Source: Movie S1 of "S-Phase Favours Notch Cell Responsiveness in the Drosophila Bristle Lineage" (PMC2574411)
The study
The authors film sensory bristle precursor cells in living Drosophila pupae and switch Notch signalling on at different times after the primary precursor cell (pI) divides, to test whether the cells' response depends on when the signal arrives. Notch signalling normally helps make sister cells in this lineage different.

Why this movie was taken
The pupa carries the temperature-sensitive Notch allele N-ts1, non-functional at 30°C and functional at 18°C. One shift reaches clusters of different ages in the same field. The neuralized-Gal4 driver expresses H2B::YFP, marking nuclei of pI and its descendants; signal appears dark on a light background. Single panel, dorsal view, anterior left; each image merges 5 optical sections. The bar at top right is red at 30°C and blue at 18°C (shift stated as 18h54). The clock at top left is h:min after pupal formation, from 17:0 to 25:42 over 88 frames, about 6 min apart. Development is slower at 18°C. No scale bar.

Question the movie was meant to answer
How do the cells in each cluster divide, and what nuclei result, before and after the temperature change?

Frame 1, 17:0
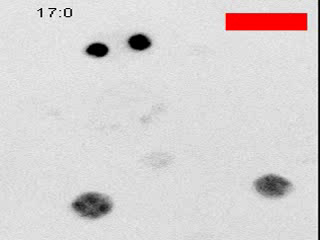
Each sensory bristle on the fly's back is built from one precursor, pI, which divides along the anterior-posterior axis. From other work, the anterior daughter, pIIb, inherits Numb, which blocks Notch. The posterior daughter, pIIa, receives Notch signalling. pIIa then divides within the epithelial plane to give shaft and socket cells, while pIIb divides first, along the apical-basal axis, giving a small glial cell and pIIIb, which makes neuron and sheath. Without Notch, the posterior cell behaves like a second pIIb, so division order, orientation and daughter size report fate.

The pupa is now at 30°C, so the N-ts1 receptor is non-functional, with nearly two hours to go before the shift. The clusters are at different ages. Two small, compact nuclei, strongly marked by H2B::YFP and lying roughly anterior-posterior to each other, are probably sisters from a completed pI division, and without Notch both may be heading toward a pIIb-like state. Two larger, solitary nuclei with paler, mottled interphase chromatin are probably undivided pI cells. A very faint nucleus between them may be a cell only beginning to express the driver, or one lying out of focus. Restoring Notch will therefore reach the older pair later after its birth than any daughters the solitary cells produce.

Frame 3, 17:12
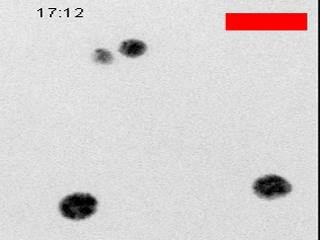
The pair of sisters has just left mitosis and is rebuilding interphase nuclei. At 17:0 their H2B::YFP was dense and uniform, as in telophase chromatin, and the two masses already lay far apart with no unbound H2B::YFP visible between them. Within six minutes it became paler and mottled, as expected when chromosomes decondense, and by 17:12 the two nuclei lie about a quarter closer together, probably as the spindle disassembles and the cells relax. So the earlier note's "compact nuclei" were newborn, which dates this pI division to shortly before 17:0 and makes the sisters about two hours old at the 18h54 shift.

The posterior nucleus is now larger and more strongly marked than the anterior one. In normal clusters pIIa is somewhat larger than pIIb, an asymmetry of the division itself that does not need Notch, but a deeper anterior nucleus would also look fainter.

The two solitary pI cells remain undivided. Their stronger, coarser chromatin signal could be early condensation, though focus could also explain it. The very faint nucleus is no longer detectable, so its identity stays open.

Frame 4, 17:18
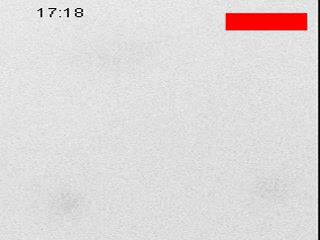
No cell event can be read from this interval. H2B::YFP fades to blurred traces in all the clusters at once, with the two solitary pI cells still marked by single faint smudges at about their former positions and the young sister pair barely detectable. The histone reporter is stable and bound to chromatin, so nuclei of different ages would not all lose it within six minutes. Simultaneous cell death or driver shut-off is equally implausible. The epithelium has most likely moved out of the imaged optical sections, through pupal movement or focus drift.

The pupa is still at 30°C, so Notch remains non-functional. Whether either pI cell has begun mitosis is hidden here. This also weakens the earlier readings based on signal strength: the coarser pI chromatin, the fainter anterior sister and the vanished faint nucleus could all partly reflect depth.

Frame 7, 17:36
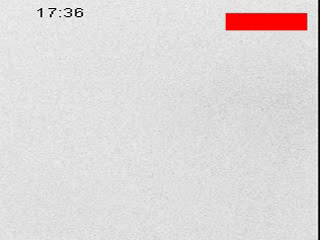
No cell behaviour can be followed here, because the bristle lineage now lies outside the imaged sections. The last H2B::YFP traces of the two pI cells are nearly gone by 17:24, and no nucleus has returned by 17:36. This loss, following the field-wide blurring at 17:18, supports the earlier reading that the epithelium moved out of focus rather than that the cells died or shed their histone reporter. A faint haze posteriorly at 17:36 is much too broad and shapeless to be a nucleus. It is probably out-of-focus light, perhaps from tissue or cuticle.

The gap matters for dating the clusters. From other work, chromosome condensation through anaphase in pI can fit within a few tens of minutes, so either pI cell could pass through much of mitosis unseen. If pairs replace them when the tissue returns, their births can only be bracketed. Notch remains non-functional at 30°C, so any daughters born now would begin life without its signal.

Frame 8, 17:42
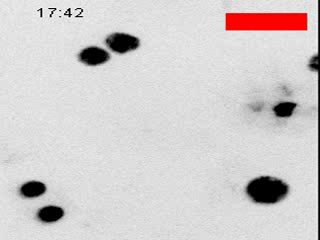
The bristle lineage is back in the imaged sections with strong H2B::YFP in every cluster. This confirms that the cells neither died nor shut off the driver during the blank interval. Two pairs of nuclei are now present. The closely apposed pair, with a slightly larger posterior nucleus, is probably the sisters born near 17:0. The other pair is smaller, near-equal and more widely separated, as expected soon after a pI division. If it replaced one of the solitary pI cells during the gap, its daughters will be roughly 1 h 10 min to 1 h 35 min old at the shift. The field may also have shifted, though, so these matches are tentative.

One large, single nucleus is probably a pI that has yet to divide. Near it, a small, angular, dense body could be condensed mitotic chromatin or a pyknotic nucleus, and its faint neighbours are unidentified. The signal is near saturation, so its darkness alone does not show condensation. Notch is still non-functional.

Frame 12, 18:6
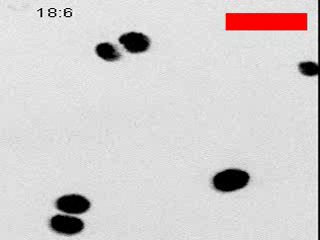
The younger sisters are settling into interphase. Their nuclei were small and apart at 17:42, then enlarge by more than half and draw together, as expected when chromosomes decondense and the spindle disassembles. The cytoplasm held no unbound H2B::YFP at 17:42, so this pI division was already some minutes past anaphase, making these sisters roughly 1 h 15 min to 1 h 30 min old at the shift. They also swing around each other until they sit nearly side by side across the anterior-posterior axis. The turn is gradual and the nuclei never overlap, so the daughter born anterior can still be followed. Their similar sizes are not evidence of equal fate, since Notch is still non-functional.

The older pair stays undivided. Its nuclei touch and part again, and the anterior one looks smaller with a blurred edge, perhaps because it is sinking or tilting.

The remaining pI nucleus becomes smaller and smoother between 18:0 and 18:6 while moving anteriorly. It may be condensing before mitosis, but saturation hides its chromatin.

The angular body vanished by 17:48 without identifiable daughters, making a mitotic pI less likely; it was perhaps debris or a mobile cell. A dense nucleus at the posterior edge belongs to a further cluster, mostly out of view.

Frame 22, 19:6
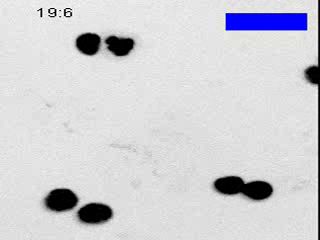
The last pI divides just before Notch is restored, giving this field three sister pairs of different ages at the shift. By 18:18 its nuclear envelope has broken down: unbound H2B::YFP fills a rounded cell around a compact chromatin mass set toward the anterior side. This confirms the condensation suspected at 18:6. By 18:36 chromatin lies at the two outer ends of a pinched cell, showing division along the anterior-posterior axis. The cytoplasmic haze then clears as nuclei re-form and approach each other, so these sisters are only about 20 to 25 minutes old at 18:54; the other pairs are roughly 1 h 15 min to 1 h 30 min and about 2 h old.

In the oldest pair, the anterior sister fades and recovers, which fits a change in depth. From 18:12 to 18:48 its posterior sister shows coarse chromatin around a clear gap, then becomes ragged and lobed by 19:6, starting mitosis. It may therefore have been in early prophase already when the temperature fell, although a nucleolus could also leave such a gap.

The middle pair swings back so that the sister born anterior again lies anterior, undivided. Low temperature should restore Notch function, but no fate response is visible yet.

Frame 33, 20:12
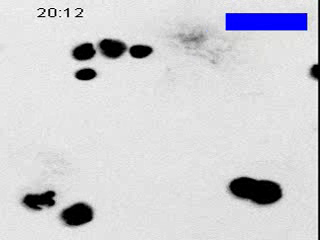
Both cells of the oldest pair divide soon after the shift, as expected if both took the pIIb-like state before Notch returned. The posterior sister, lobed at 19:6, was indeed in mitosis: by 19:18 it has split, with unbound H2B::YFP still hazing the cytoplasm. Its anterior sister condenses into a ragged mass by 19:30 and separates by 19:36. Normally pIIb divides before pIIa, so the posterior cell going first is unusual. Each division leaves a larger and a smaller nucleus, which suggests two pIIb-type divisions, each perhaps making a glia-like cell and a pIIIb-like cell. Depth also affects apparent size, and the merged sections cannot prove apical-basal orientation.

At 20:12 the anterior cell of another pair, probably the middle-aged one, has condensed, ragged chromatin and is entering mitosis, while its posterior sister stays in interphase. That is the normal pIIb-first order, so Notch may have rescued the posterior cell, though the delay could still prove short. The youngest pair remains undivided.

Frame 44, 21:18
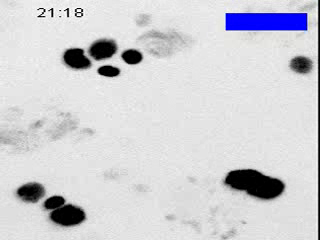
The middle-aged pair becomes a three-cell cluster because only its anterior cell divides. By 20:24 that cell's chromatin has separated into two compact masses. By 21:18 one daughter nucleus is large, pale and mottled, and the other is small and dense beside the undivided posterior sister. The unequal sizes fit a pIIb division into a pIIIb-like cell and a small glia-like cell, although depth could exaggerate the difference.

The posterior sister has now stayed in interphase for nearly an hour after that division, whereas the oldest pair's two divisions fell within about 20 minutes, posterior cell first. This strengthens the idea that restored Notch reached this sister in time to make it pIIa-like. Slower development at 18°C also lengthens the delay, so its own division must decide.

The oldest cluster still has four nuclei, two larger and two smaller; they rearrange without dividing. One larger nucleus is notched at 21:18, perhaps approaching mitosis or merely folded. The youngest pair remains undivided about 2 h 40 min after birth.

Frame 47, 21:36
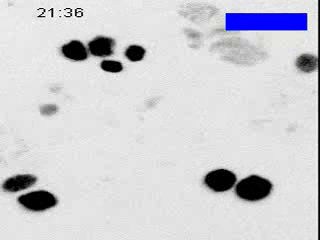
In the oldest cluster, a pIIIb-like cell may be starting a slow prophase. One of the two larger nuclei develops a ragged outline by 21:24 and keeps it through 21:36, as expected for condensing chromosomes, but it also looks paler and blurred along one side, so depth could contribute. The notched nucleus noted at 21:18 is the other large one, and it smooths out, so that notch was a transient fold rather than approaching mitosis. Two such divisions here would support a double pIIb fate.

In the middle cluster, the small glia-like nucleus merges with the outline of the undivided posterior sister at 21:24 and is indistinguishable from it by 21:30. It probably slid beneath that larger nucleus, since the merged sections cannot separate depths. No fragments suggest that it died. The posterior sister stays in interphase, still consistent with a rescued pIIa-like fate.

The youngest sisters' overlapping nuclei separate into two large, smooth ones. Neither has divided about three hours after birth, and slower development at 18°C probably contributes.

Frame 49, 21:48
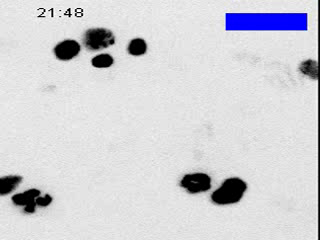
Both younger clusters now enter mitosis in an order that fits Notch-restored sister differences. In the middle cluster, the posterior sister condenses its chromatin, ragged at 21:42 and resolved into separate dense arms by 21:48, about 1 h 25 min after its anterior sister divided. It divides ahead of the pIIIb-like cell, as pIIa normally does. That strengthens the rescue reading, but the plane of division and the sizes of its daughters must still confirm it. One detached piece of this figure could be the hidden glia-like nucleus rather than chromosomes.

In the youngest pair, only the anterior sister condenses, its chromosomes forming a ragged ring around a small clear centre, probably prometaphase. This is about 3 h 10 min after birth. Its posterior sister bends into a smooth bean shape without condensing, so the pair begins in normal pIIb-first order.

In the oldest cluster, the ragged pIIIb-like nucleus becomes paler with discrete dense clumps, consistent with slow prophase, although greater depth could also dim it.

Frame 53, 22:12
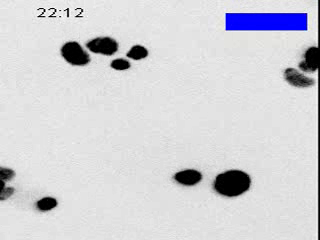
Both younger clusters complete the divisions they had begun, and each looks like normal lineage behaviour. In the middle cluster, the posterior sister's chromosomes gather into a compact mass by 21:54, and its chromatin separates along the anterior-posterior axis by 22:06. By 22:12 the posterior daughter lies well apart, with unbound H2B::YFP still hazing the cytoplasm between them. This wide separation in the epithelial plane fits a pIIa division into shaft and socket cells and adds to the evidence that Notch rescued this cell, although a planar view alone cannot exclude a tilted spindle. The field edge cuts off its sister, so their sizes cannot be compared.

In the youngest pair, the anterior cell splits by 22:00. One daughter's chromatin presses against the undivided posterior sister and is hidden by 22:12, probably beneath it, as a glia-like cell might be.

The oldest cluster still has four nuclei. Its ragged nucleus stays undivided and uneven, with coarse chromatin around a clear gap from 22:0 to 22:12, so slow prophase remains possible. A further cluster, present at the posterior edge since before the shift, now comes into view with an unknown history.

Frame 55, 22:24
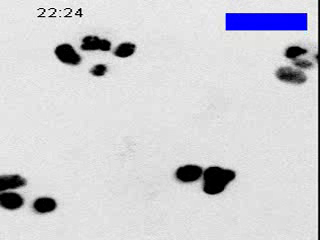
The middle cluster's posterior sister completes its division into two daughters of about equal size. By 22:24 the field has shifted enough to show more of the anterior daughter. Both nuclei are round, the gap between them has narrowed and the cytoplasmic H2B::YFP haze has cleared, as expected when nuclear envelopes re-form. Near-equal daughters lying side by side in the epithelium fit a shaft/socket division, supporting a rescued pIIa fate. The elongated nucleus beside them is probably the pIIIb-like cell.

In the oldest cluster, one larger nucleus becomes deeply lobed and clumped at 22:18 and 22:24, with separate chromosome arms, while the other stays smooth. A pIIIb-like cell is therefore entering mitosis, continuing its slow prophase.

In the youngest cluster, the anterior daughter's nucleus enlarges and meets its undivided posterior aunt. A lobe now protrudes from that posterior nucleus, perhaps the hidden glia-like nucleus re-emerging. The most posterior cluster has at least three nuclei, of unknown history.

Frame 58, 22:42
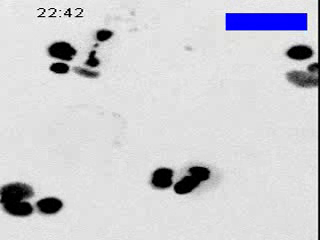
In the oldest cluster, a pIIIb-like cell divides, completing the slow mitotic entry seen up to 22:24. Its ragged chromatin gathers into a compact block by 22:36 and has split across the anterior-posterior axis by 22:42. A small piece trails between the masses, probably late-separating chromatin. Normally pIIIb yields neuron and sheath. The other larger nucleus remains undivided; its newly uneven edge may be early condensation. If it divides too, the double-pIIb reading will gain support. The two smaller nuclei fade and one recovers, consistent with depth changes.

In the youngest cluster, the posterior sister is now in mitosis. At 22:42 unbound H2B::YFP hazes the cytoplasm around a dense, compact mass, so its nuclear envelope has broken down, about 40 minutes after its anterior sister divided. The elongated nucleus against it is probably the glia-like daughter re-emerging, although anaphase cannot be excluded. The order fits pIIa after pIIb; its daughters must confirm the fate.

The middle cluster's visible nuclei remain in interphase.

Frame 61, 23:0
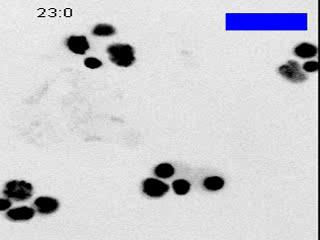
The youngest cluster completes a pIIa-like division, while the oldest sends a second pIIIb-like cell into mitosis. In the youngest, the posterior sister's chromatin separates by 22:54. By 23:0 two compact, near-equal nuclei lie far apart, mainly along the anterior-posterior axis, joined by a band of unbound H2B::YFP that identifies them as sisters. This fits a planar shaft/socket division, so Notch restored about 20 to 25 minutes after birth probably sufficed. The small nucleus outside that band is probably the glia-like cell, beside the larger pIIIb-like nucleus.

In the oldest cluster, the remaining large nucleus condenses into a ragged, gapped figure at 22:48 and an angular mass by 23:0, probably prometaphase to metaphase. Two pIIIb-like cells strengthen the double-pIIb reading. The first one's daughters round up; one apparently overlaps the faint nucleus, creating a misleadingly large outline.

The middle cluster now shows four nuclei, including a small one at the field edge, perhaps glia-like. Its clumpy nucleus may be a pIIIb-like cell in prophase, though depth could contribute.

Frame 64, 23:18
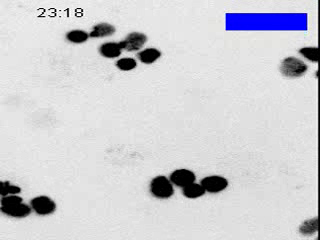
The oldest cluster has become a six-nucleus group, because its second pIIIb-like cell divides. The angular mitotic figure is gone by 23:6, replaced by additional compact nuclei that enlarge by 23:12, although rapid rearrangement prevents certain pairing of the sisters. Six nuclei fit two pIIIb divisions plus two glia-like cells, strongly supporting a double pIIb fate: Notch returned too late, about two hours after birth, to make a pIIa. Four of the nuclei are dense and two are paler, each with a dense lobe at its anterior side by 23:18. One of the paler nuclei is a daughter of the first pIIIb division: it held its place from that division and turned from dense to pale between 23:0 and 23:6. The other emerges from the merged outline of its sister and a glia-like nucleus. The paler pair may therefore be those two sisters, with their chromatin unpacking as they differentiate, but depth could also pale them.

In the middle cluster, the clumpy nucleus now displays dense chromosome arms, confirming mitotic entry by its pIIIb-like cell.

In the youngest, the presumed pIIa daughters enlarge, remain near-equal and move closer as the cytoplasmic H2B::YFP clears, completing mitotic exit.

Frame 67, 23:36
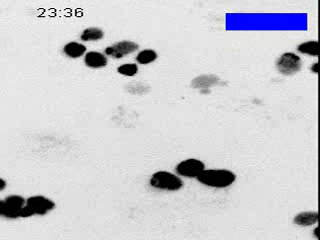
The oldest cluster stays at six nuclei, none of them in mitosis, consistent with cells that have left the division program. Four are dense and smooth. In the two paler ones, at least one of them a pIIIb daughter, H2B::YFP is unevenly packed. The posterior of these stretches and by 23:36 carries two compact clumps instead of one. These could be blocks of heterochromatin in a differentiating nucleus, overlap with a neighbour, or early apoptotic condensation, but the nucleus has not broken up.

The middle cluster's pIIIb-like cell has probably divided. Its chromosome arms are replaced at 23:24 by separate compact masses at the field edge, though drift cuts off the outcome.

In the youngest cluster, the small, presumed glia-like nucleus merges with the outline of the posterior nucleus, probably by overlap. The anterior nucleus elongates and shows a small gap in its chromatin at 23:36, either a fold or early condensation.

The faint, changing shapes between clusters are probably mobile cells or out-of-focus tissue.

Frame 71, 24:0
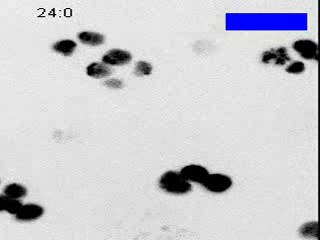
The pIIIb-like cell of the youngest cluster is probably entering mitosis, which would keep this cluster on the normal schedule after its pIIb-like and pIIa-like divisions. Its anterior nucleus is ragged by 23:54 and knobbly at 24:0, about two hours after its birth, while the presumed pIIa daughters stay smooth. In the posterior cluster of unknown history, one nucleus passes from mottled chromatin to separate dense clumps, a gradual prophase lasting over 20 minutes. It may also be a pIIIb-like cell.

The oldest cluster keeps six nuclei without further division. Three of its four dense nuclei lose H2B::YFP signal one after another, while the most anterior stays dense. They are probably sinking, as expected of internal cells, whether neuron-like, sheath-like or glia-like. Two of the fading nuclei reveal a dense patch like those in the paler nuclei, which remain unbroken. Such patches are therefore common in this cluster and are more likely ordinary heterochromatin than early apoptosis.

The middle cluster's nuclei rearrange at the field edge, with no clear division.

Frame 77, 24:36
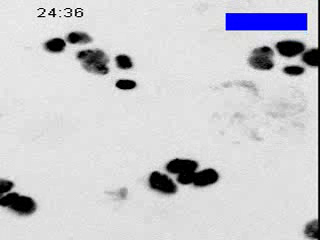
The posterior cluster of unknown history probably completes its pIIIb-like division. Its clumped chromosomes gather into a compact, angular mass by 24:6 and separate by 24:12 into two small masses, roughly across the anterior-posterior axis. The daughters then enlarge, pale and press together, as expected of decondensing nuclei that may also be sinking. With two large nuclei and one small one beside them, this cluster now shows five nuclei, the number expected of a normal lineage (shaft, socket, neuron, sheath and glia), although its Notch history is unknown.

The oldest cluster keeps six nuclei. Its two faint posterior nuclei regain strong H2B::YFP by 24:6 and 24:12, while two central ones grow paler and overlap. Signal strength here therefore follows depth at least in part and cannot by itself identify the glia-like cells.

In the youngest cluster, the pIIIb-like nucleus stays ragged but undivided, consistent with slow prophase at 18°C. The small, probably glia-like nucleus re-emerges between the presumed pIIa daughters. The middle cluster remains cut off by the field edge.

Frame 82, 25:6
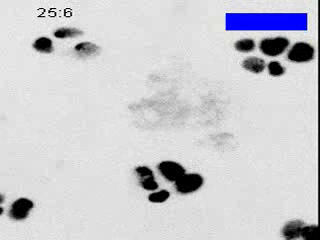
The youngest cluster's pIIIb-like cell finally divides, about three hours after its birth. Its condensed chromosomes open into a ring by 24:54, typical of prometaphase, gather into a ragged mass by 25:0, and by 25:6 pull into two masses across the anterior-posterior axis with strands still between them, probably anaphase. With the two large, near-equal presumed pIIa daughters and the small glia-like nucleus, now clearly separate, this cluster is reaching the normal five nuclei. That supports rescue by Notch restored soon after birth.

The posterior cluster's pIIIb-like daughters have separated, so all five of its nuclei are distinct.

In the oldest cluster, the most posterior nucleus moves away from the others as it fades between 24:36 and 24:54, as a glia-like cell leaving the cluster might, and its neighbour fades next. By 25:6 only three outlines remain, one of them possibly two overlapping nuclei. None fragments and neighbouring clusters stay strongly marked, so these cells may be sinking below the imaged sections, migrating away or lying in locally tilted tissue. The middle cluster is largely lost at the field edge.

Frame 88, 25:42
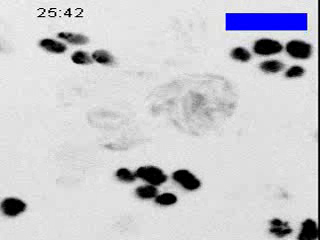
The youngest cluster completes its lineage. By 25:12 its pIIIb-like cell's chromatin has become two separate small nuclei, confirming anaphase, and the cluster keeps two large and three small nuclei to 25:42. This is the normal count, fitting a pIIa rescued by Notch soon after birth. The posterior cluster also holds five.

In the oldest cluster, a small, dense body appears at the posterior end at 25:12, moves away, then shrinks and fades by about 25:36 beside a large, faint cell. It is probably one of the glia-like cells, dying or migrating away. Apoptosis is known for this glial cell, but neither fragmentation nor engulfment is visible, and it could have left focus. At least one other nucleus returns, supporting a depth change for part of the earlier fading. Four similar nuclei remain, as expected of two neuron/sheath pairs, though their identities need markers.

A cell in a further cluster at the posterior edge condenses its chromosomes into discrete clumps by 25:42, entering mitosis. The middle cluster's outcome stays cut off.

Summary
Each bristle precursor, pI, divides into two sisters, and Notch signalling makes one pIIa while the other, with Notch blocked by Numb, becomes pIIb. At 30°C, pI divided in three clusters, shortly before 17:0, between 17:18 and 17:42, and at 18:18-18:36, so one return of Notch at 18:54 met sisters of three ages.

In the oldest pair, both sisters divided within about 20 minutes (19:18 and 19:36), each apparently unequally. Two pIIIb-like cells then divided (22:42 and about 23:6), making six nuclei.

In the middle pair, only the anterior sister divided early (20:24). The posterior waited until 22:06 and gave near-equal planar daughters. The pIIIb-like cell probably divided near 23:24.

The youngest pair followed the normal order: anterior at 22:00, posterior at 22:54, then the pIIIb-like cell at 25:6, giving five nuclei by 25:12. Some intervals were lost to focus (17:18-17:36) or to drift at the field edge.

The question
Partly answered. Before the shift, only pI divisions were complete. Afterwards, the oldest pair divided like two pIIb cells, reaching six nuclei (19:6-19:36, 22:42, 23:18), so Notch about two hours after birth came too late. The youngest pair gave the normal sequence and five nuclei (21:48, 23:18, 25:42). The middle pair, roughly 1 h 15 min to 1 h 30 min old at the shift, divided pIIb-first, then pIIa-like (20:24, 21:48-22:24), suggesting rescue, but its final count was cut off. The response therefore appears to depend on age, with the window closing somewhere between the ages of the middle and oldest pairs. The oldest posterior sister may have been in early prophase already at the shift (18:12-18:48), so the window could close at any earlier cell-cycle step; nothing here reports S phase or G2. Limits are one cluster per age, ambiguous depth, no fate markers and no unshifted control.

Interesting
First, in the oldest pair the posterior sister divided before the anterior one. Without Notch the sisters may still differ through inherited size or determinants, or the order may be random. The order is clear, but from one pair. Scoring many N-ts1 pairs held at 30°C, with Numb marked, would test this.

Second, the interval between sister divisions was about 1 h 40 min in the middle pair but about 55 minutes in the youngest. In the study's other movie, a cluster with the normal order, at 25°C apart from a brief heat shock, also took about 55 minutes (19:42 to 20:36). At 18°C a longer interval would be expected, so either pair could be the unusual one. Returning Notch may hold back a cell already advancing on a pIIb-like schedule, or different exposure to 30°C could contribute. My confidence is low. Cell-cycle and Notch-activity reporters, over graded shift times and in clusters kept at 18°C, would separate these.

Third, the oldest cluster went from six visible nuclei to four by 25:42. One nucleus moved away and faded (24:36-24:54), then a small dense body left the cluster and shrank to about a third of its outline between 25:12 and 25:24. In normal bristles the single glial cell dies at about 21-24 h, with a small, bright, condensed nucleus (PMC2715135), so two departures would fit two glia-like cells from two pIIb divisions. Sinking out of focus remains possible. A caspase sensor, Repo staining, deeper stacks and p35 expression would test this.

